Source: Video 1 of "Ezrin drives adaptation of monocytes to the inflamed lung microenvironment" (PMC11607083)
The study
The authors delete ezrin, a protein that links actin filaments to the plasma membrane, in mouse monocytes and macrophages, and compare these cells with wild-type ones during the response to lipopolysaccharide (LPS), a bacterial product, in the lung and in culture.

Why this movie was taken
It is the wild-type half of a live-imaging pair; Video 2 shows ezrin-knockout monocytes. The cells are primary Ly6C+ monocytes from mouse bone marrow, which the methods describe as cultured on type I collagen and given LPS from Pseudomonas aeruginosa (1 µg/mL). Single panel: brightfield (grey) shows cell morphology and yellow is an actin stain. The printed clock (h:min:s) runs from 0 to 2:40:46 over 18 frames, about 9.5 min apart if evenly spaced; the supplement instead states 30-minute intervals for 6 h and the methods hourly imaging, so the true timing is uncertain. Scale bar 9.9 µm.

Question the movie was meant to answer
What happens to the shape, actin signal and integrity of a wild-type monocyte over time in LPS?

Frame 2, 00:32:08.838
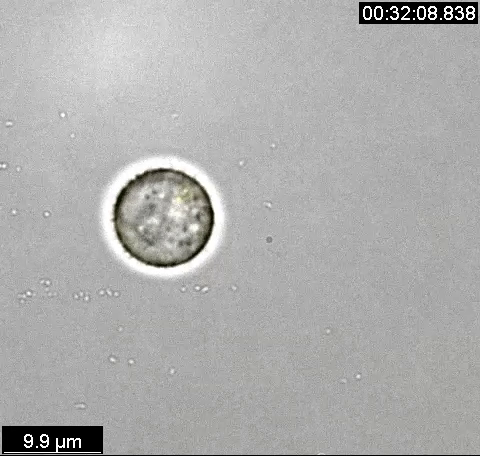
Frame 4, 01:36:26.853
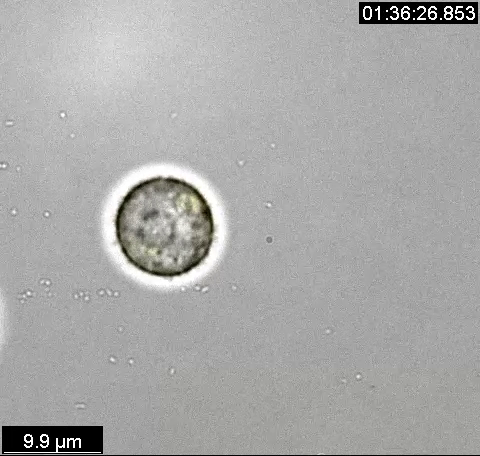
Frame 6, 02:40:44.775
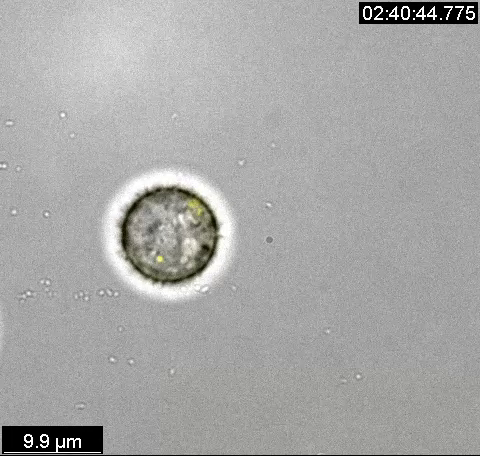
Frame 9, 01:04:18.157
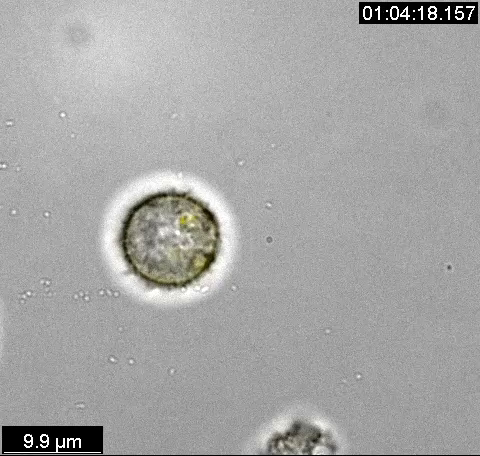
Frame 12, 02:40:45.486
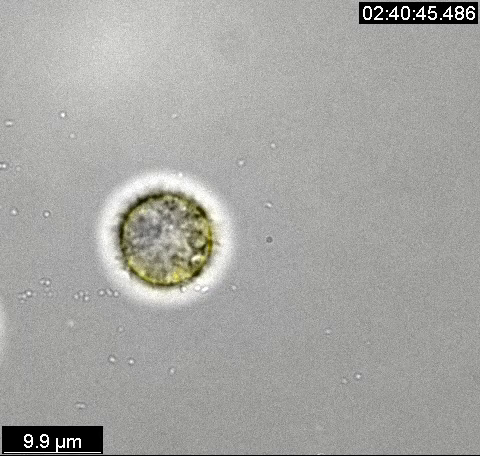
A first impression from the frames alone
Actin stain marks internal foci long before it marks the cortex that a taut sphere should already have. Seen: stain appears first as an internal patch (frames 2 to 8) and a compact spot (frames 5 and 6). A thin cortical line becomes clear only around frame 9, and near-complete rim staining only by frames 14 and 15. Established knowledge: a rounded leukocyte normally has an F-actin cortex, and a freely permeant probe should label it early. Inference: either the cortex began actin-poor and was reinforced late, or the probe first accumulated in endosomes and reached the cytosol and cortex later. The second route would make much of the rise a report of uptake. The earlier notes say the knockout has cortical stain from its first frame, so a genotype difference in probe entry should be tested before one in actin assembly.

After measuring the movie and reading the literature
Actin stain: inner spots brighten before cell edge
In one wild-type immune cell the actin colour brightens in a few internal spots before it strongly fills in an edge that was already faintly marked, and slow entry of the dye is a likelier but untested reason than the cell building a new actin shell.

The cause of this staining order cannot be tested here: there is one wild-type cell, no named live dye, no loading time, and no untreated or unstained movie. What can be checked is whether the order is real and which explanations it strains.

A resting monocyte normally has an actin shell under its membrane. In 1 of 1 wild-type cells, internal spots brighten before the edge does so strongly: an upper-right patch from frame 2 and a separate compact spot in frames 5 and 6, while the rim reaches half its rise at frame 13.2. The edge is not unmarked, however. Frame 1 already has a complete faint ring, about three times the interior level, before any spot is detected. The first reader thus saw a real late rise plus a visibility threshold. Stage focus is stable and total signal rises 5.2-fold.

In 0 of 1 knockout cells do spots come first. Its rim is bright from frame 1 and the same detector finds clear spots only from frame 7.

An actin-poor starting cortex is disfavoured, though not for this very cell: the authors describe resting monocytes of both genotypes as enriched in membrane F-actin, and both untreated wild-type cells in Fig. 6A show it. I therefore favour, at about 50%, a rise dominated by progressive probe labelling. The only listed actin stain is Alexa 488 phalloidin and imaging used a FITC channel; that it was used live is inference. In fibroblasts, fluorescent phalloidin marks membrane, then vesicles, then partly filaments (PMC3511042). Live macrophages were elsewhere loaded with SiR-actin a day before recording.

Several measurements go against a vesicle-to-cortex route, which I put at only 20%. Detected spots hold at most 3.9% of the signal, persist or reappear as the rim grows, and match brightfield vesicle texture in only 4 of 8 frames. The rim brightens first beside the patch, but blur could cause that. The knockout rim falls, rises and falls again before bursting, which simple accumulation does not predict. Real cortical strengthening (25%) and gradual membrane damage (15%) remain open.

I saw no report of this order in the text passages or figures opened, but Supplementary Fig. S9C, an actin-stain time course by legend, could not be displayed. What remains is a caution about one pair of cells: yellow brightness should not be read as actin amount until dye entry is controlled. A fixed phalloidin time course beside the live dye and fluorescent dextran, in both genotypes with and without LPS, would decide.

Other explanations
1. Real reinforcement of cortical F-actin in LPS, probe already equilibrated (about 25%). For: membrane spikes become visible in the same period; a frame-1 rim shows some probe already reaches the edge; the knockout rim goes both down and up. Against: untreated fixed cells already have a strong cortex. Untested: no WT untreated-versus-LPS F-actin plot in the figures opened; Fig. 6B compares genotypes in LPS only.
2. Early membrane damage admits probe (about 15%). For: vacuolated right half by frame 18; knockout total rises from 388k to 686k at bursting, f13-14, although area rises too and halo clipping limits the measure. Against: WT rises gradually and stays round.
3. Foci are autofluorescence or dye aggregates unrelated to the rim (about 5% as the main account of the sequence). For: compact spot, drifting yellow particles in Video 2. No unstained control.
4. Foci are real endosomal actin (about 3% as the main account). For: by-eye overlap with rings. Against: texture test inconclusive; cannot explain the rim rise.
5. Display or focus artefact (about 2%). Against: specks stable; foci and rim change independently. Not excluded: movement of the cell's own optical plane contributing a part.

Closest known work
Nearest, opened by passages: PMC3511042. TRITC-phalloidin on live NIH 3T3 fibroblasts: membrane at 1 h, endocytic vesicles at 6 h, some filaments at 24 h. Same: edge, vesicle-like spots, then filament-like label. Differs: cell, fluorophore, much slower, known probe. Left as new: only a possible instance in one LPS-treated mouse monocyte with an unnamed probe.
PMC13504987, opened by passages: phalloidin described as membrane-impermeable and delivered by carriers into cancer cells. Same: entry limits live labelling. Differs: carriers.
PMC6567851, opened by passages: human macrophages loaded with SiR-actin 24 h before live imaging. Same: live actin dye in mononuclear phagocytes. Differs: loading allowed to finish before recording; staining order not examined in the passages read.
PMC12702681, abstract opening only: LPS induces macropinocytosis in macrophages; a possible route, no actin dye.
PMC11535515, abstract opening only: ERM-null macrophages still form actin structures; not about probe entry.

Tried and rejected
- Foci as compression noise: rejected, contrast above 80 units in several frames, detector silent in frame 1.
- Early rim as a dark-pixel overlay effect: not supported.
- Stage focus drift: not supported.
- One common gain change: rejected; rim/interior ratio is 2.2-3.2 in frames 1-6 and 5.0-6.5 in frames 14-18.
- Foci emptying into the rim: not supported; share never above 3.9%, foci persist or reappear.
- Foci on vesicles by brightfield texture: inconclusive, 4 of 8 frames; claim withdrawn to by-eye only.
- A pooled half-rise time for foci: withdrawn, as it mixes two objects.
- Literature searches found no direct live-phalloidin test in monocytes or LPS actin time course.
- Detector merges with rim structures from about frame 10 and is not interpreted there.

